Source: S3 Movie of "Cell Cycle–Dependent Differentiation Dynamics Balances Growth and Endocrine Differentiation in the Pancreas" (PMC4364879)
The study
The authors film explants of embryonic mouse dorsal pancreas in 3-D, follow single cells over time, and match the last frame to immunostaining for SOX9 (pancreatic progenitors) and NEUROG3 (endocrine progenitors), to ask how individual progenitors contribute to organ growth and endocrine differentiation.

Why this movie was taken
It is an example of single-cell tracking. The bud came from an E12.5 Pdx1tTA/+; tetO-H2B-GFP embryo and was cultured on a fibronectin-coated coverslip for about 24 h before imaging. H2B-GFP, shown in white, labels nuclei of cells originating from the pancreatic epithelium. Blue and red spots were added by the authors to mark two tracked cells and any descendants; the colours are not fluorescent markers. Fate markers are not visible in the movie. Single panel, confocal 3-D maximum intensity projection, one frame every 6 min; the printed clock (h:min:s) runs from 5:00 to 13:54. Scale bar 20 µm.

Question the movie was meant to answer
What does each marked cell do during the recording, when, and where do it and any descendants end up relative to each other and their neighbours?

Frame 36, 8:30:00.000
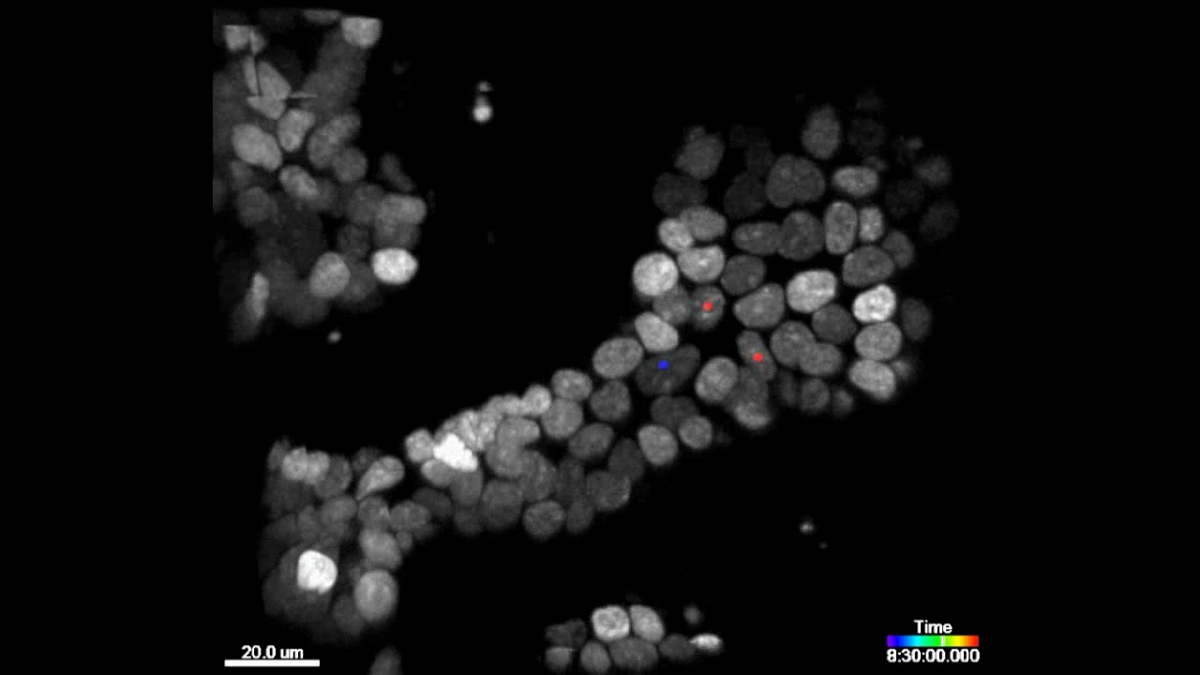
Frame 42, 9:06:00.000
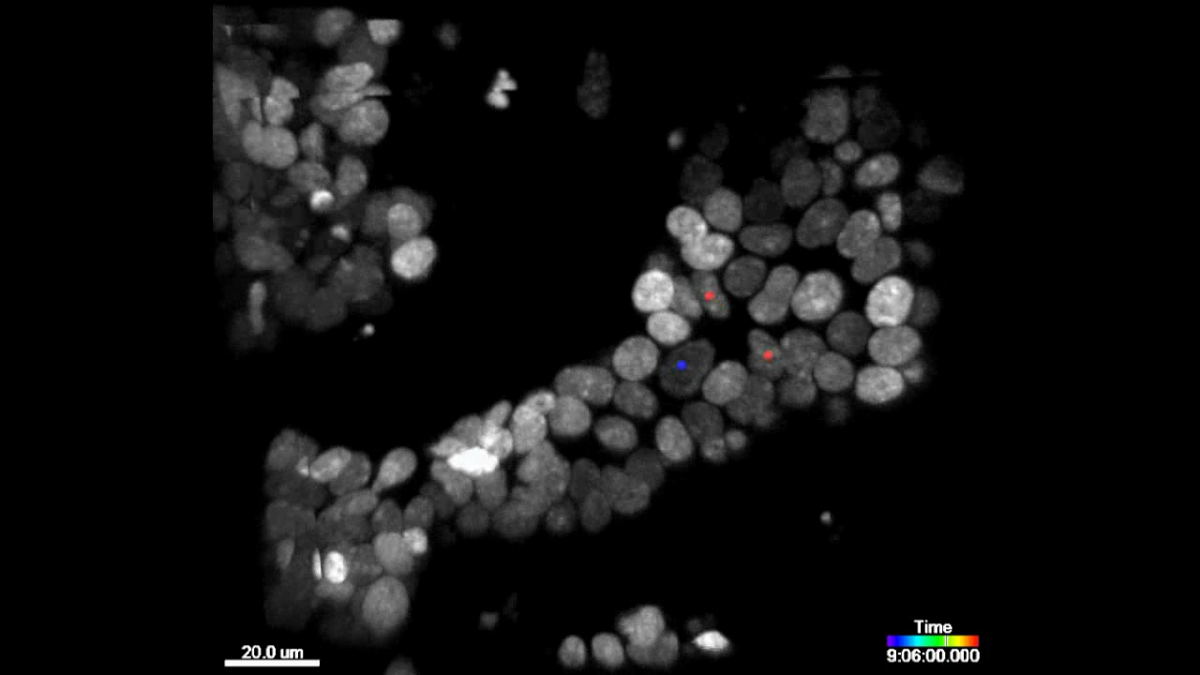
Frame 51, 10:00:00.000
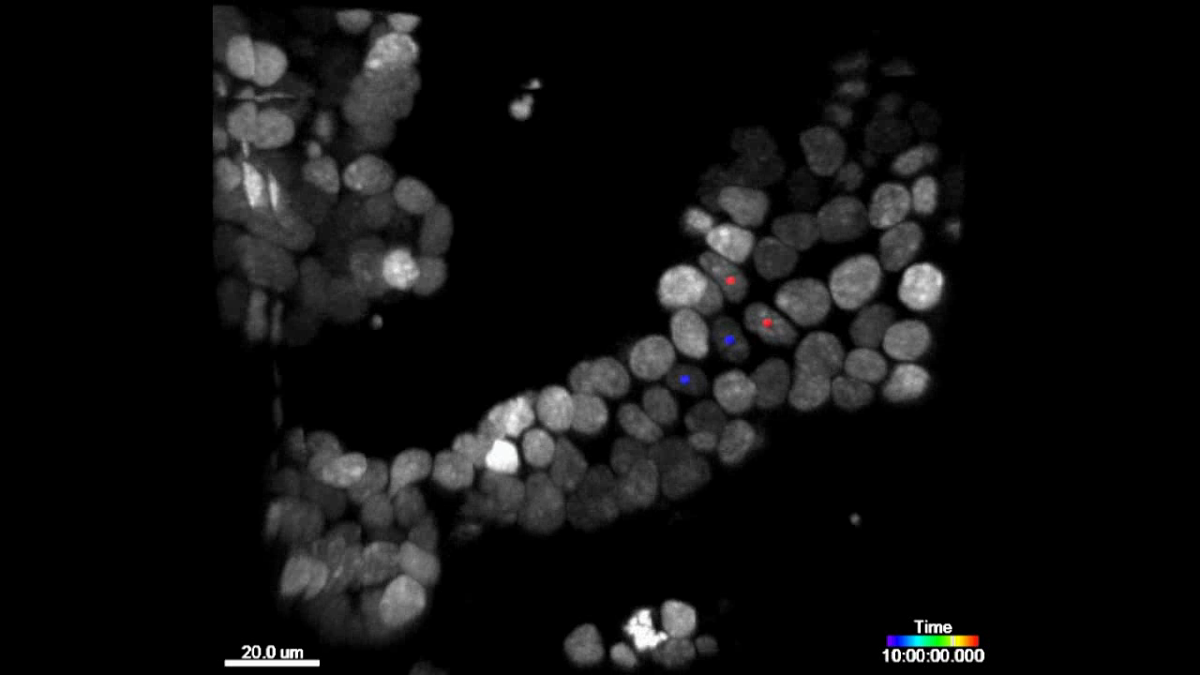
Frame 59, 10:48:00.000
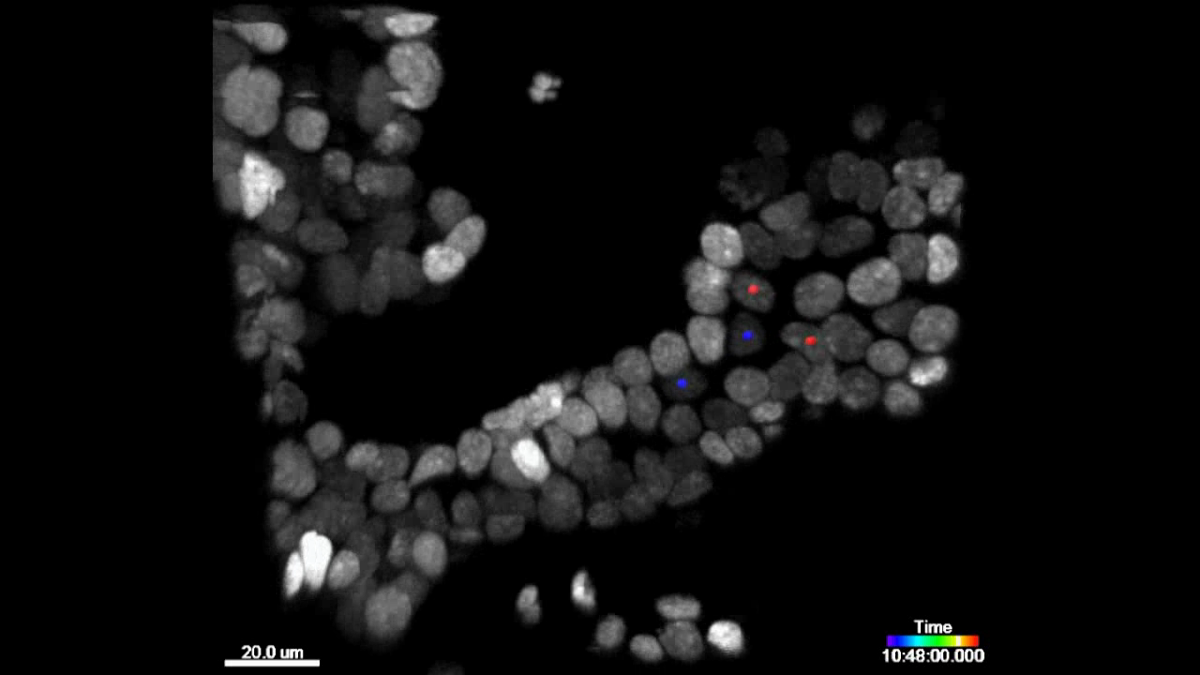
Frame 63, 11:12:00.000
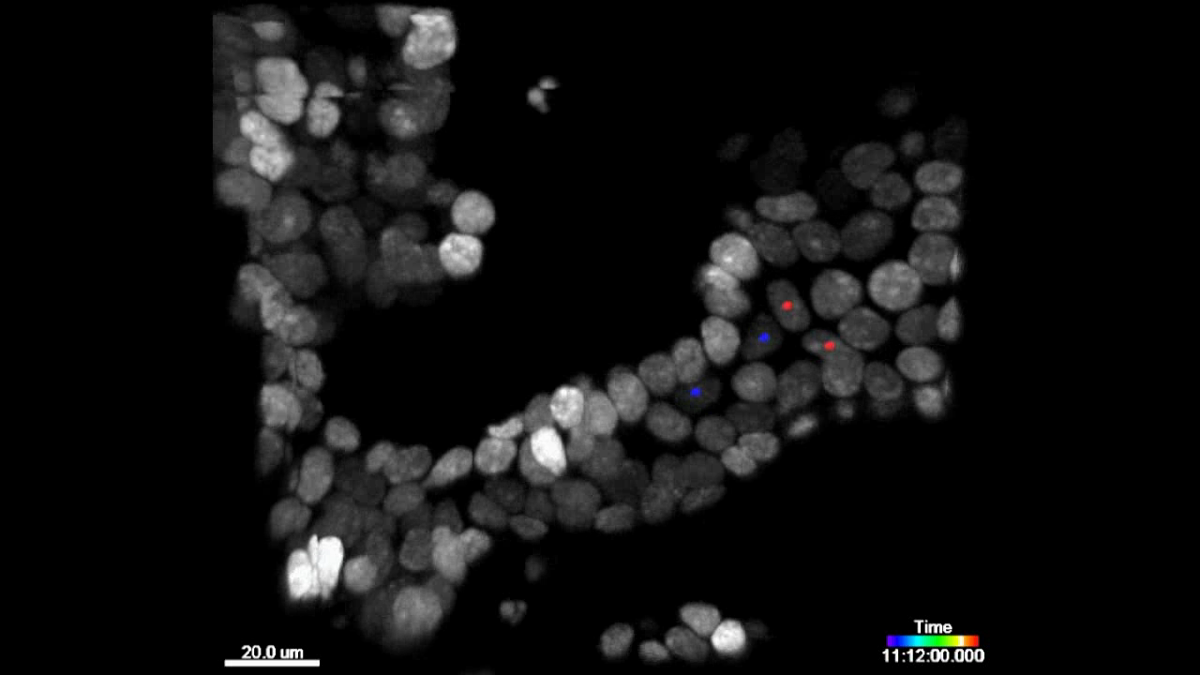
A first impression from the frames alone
A plate-like nucleus never visibly splits, gets brighter for hours and ends as a crescent. A clumped bright mass at 8:30 becomes a ragged bar by about 8:48 and holds it until about 9:18. It then rounds up, becomes smooth-edged and saturated, stays so for about four hours, and shows a notch only by 13:54. The tracked cells passed from clumping to separation in about 12-18 minutes. A bar held for at least half an hour and then lost without visible sisters suggests mitotic slippage (leaving mitosis without separating chromosomes) followed by late death. A hidden division along the viewing axis remains possible. The sustained brightness is unexplained: compaction, reporter accumulation or movement in depth could each produce it.

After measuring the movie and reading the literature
Bright bar-shaped nucleus: squeezed, probably not failed division
One very bright nucleus in a cultured mouse pancreas looked like a division that stalled and failed, but it was already bar-shaped beforehand and became bar-shaped again later, so it is more likely an ordinary bright nucleus being bent, although the decisive 3-D and DNA tests could not be run and its final crescent is unexplained.

The first reader saw an intensely labelled nucleus form a plate, fail to split, brighten for hours and end as a crescent, and suggested mitotic slippage and late death. The bar and the notch are real; the history is not supported. The decisive tests (3-D stack, DNA content, phospho-histone H3, caspase, unsaturated intensity) could not be run. Everything below concerns one nucleus.

The bright object is already a bar, 10.6-12.0 um by 5.2-5.8 um, at 8:00-8:12, before the claimed clumping. It is a horizontal bar at 8:48-9:18, a 6.6 x 6.5 um outline by 10:00, and a bar again in another orientation at 10:36. A metaphase plate is a disc, and turning a disc cannot shorten its longest side from 10 to 6.6 um. Seen edge-on, its sisters should separate within the image. These are inferences from outlines.

Both tracked mitoses (2 of 2) condensed and split in about 12-18 minutes. The red mother became speckled, then condensed for two frames, then fell from 46 to 26 um2 in one frame. The bright nucleus had no such preparation.

Several measurements go the other way. The bar is the size of a real plate (11.4 x 5.2 um). Area falls from 45 to 32 um2 over seven frames, with one 18% step, then recovers to 44, as a hidden daughter might. The bar lacks the dark surround of the real plates (0.00-0.05 against 0.81-0.88), but this fraction later rises above 0.4 in the same nucleus with no division seen, so that test is weak.

"Brighter for hours" is only partly right: the clipped fraction falls to 0.07-0.13 at 10:30-10:54 before reaching about 0.6. Clipping prevents any estimate of GFP amount, and other left-side nuclei brighten too. The final area loss is uneven.

In S4, one comparably bright nucleus also lengthens, compacts and lengthens without visibly splitting, with tracking gaps. S1 was too coarse.

Figure 1 shows the nucleus in its stills without comment. Mapping the marked cells onto the fixed image places it, within about 5 um, on a bright, curved, unfragmented, SOX9-dark nucleus. The match is probable; it supports a curved end shape but does not separate differentiation from early death. The paper says death may be a culture effect. S1 and S2 Tables were not opened.

Best reading: a strongly labelled nucleus changing shape without mitosis, about 60%. That crowding causes the shape change is untested. A hidden normal division is about 12%, slippage about 8%. The brightness and the crescent remain unexplained.

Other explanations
(a) Mitotic slippage then death, about 8%. For: bright bar at least 30 min, no sisters, plate-like size, terminal notch. Against: bar shape precedes claimed entry and recurs after claimed exit; no prophase-like stage; a single textured nucleus at frames 56-60.
(b) Normal division hidden along the viewing axis, about 12%. For: area falls by about 29% and recovers to 44 um2 in about 1.4 h; the compact outline (6.6 x 6.5) is close to a red daughter (6.4 x 5.2). Against: an edge-on plate has its spindle in the image plane, so a 90-degree turn is needed and no face-on disc about 10 um wide is seen in frames 44-50; the red area fell 43% in one frame (46 to 26), here 18% at most. Not refuted without the stack.
(c) Condensing or dying nucleus throughout, about 15%. For: extreme brightness, smooth edge, crescent, death known in these cultures. Against: over 5 h without fragmentation, and area recovers. Late death after an ordinary interphase also fits the main reading.
(d) Two overlapping nuclei or wrong identity at some point, about 5%. For: two-lobed outline in frames 20-34, merged masks after 65.
(e) Display saturation is certain, and blocks any claim on GFP amount.

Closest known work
Nearest paper opened: PMC4364879 (the source; opened by keyword). Same movie and stills; notes death in culture; does not comment on this nucleus. What is left as new: only a description of one nucleus's shape changes, not a new phenomenon.
Not opened, abstracts only, leads rather than tests: PMC7618924 (mitotic slippage in human preimplantation embryos; chromosome-level evidence absent here); PMC2834648 (drug-induced arrest and slippage in non-cancer cells; no drug here); PMC13482099 (cell density constrains mitosis in embryonic brain; genuine mitoses); PMC7538155 (nuclear crowding in zebrafish retina; movement rather than shape).
The searches returned no report of slippage in pancreatic explants; they cover titles and abstracts only.

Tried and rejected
Integrated intensity: core clipped. Fixed threshold 175 and 0.72 x peak: both merge with a neighbour in frames 65-75 and some later frames. The 0.6 x peak segmentation leaked for the dim tracked cells in most interphase frames; only isolated frames are used, so the red mother's swelling is seen, not measured. Dark-surround fraction as a mitosis test: downgraded, since it also rises without mitosis. S4 tracking has gaps. Separate lead, one cell: a dim cell near the bud tip shows resolved condensed chromosomes in frames 8-17 (about 54 min), then is no longer in place at frame 18, with a bright compact body just above; identity and fate are unclear.

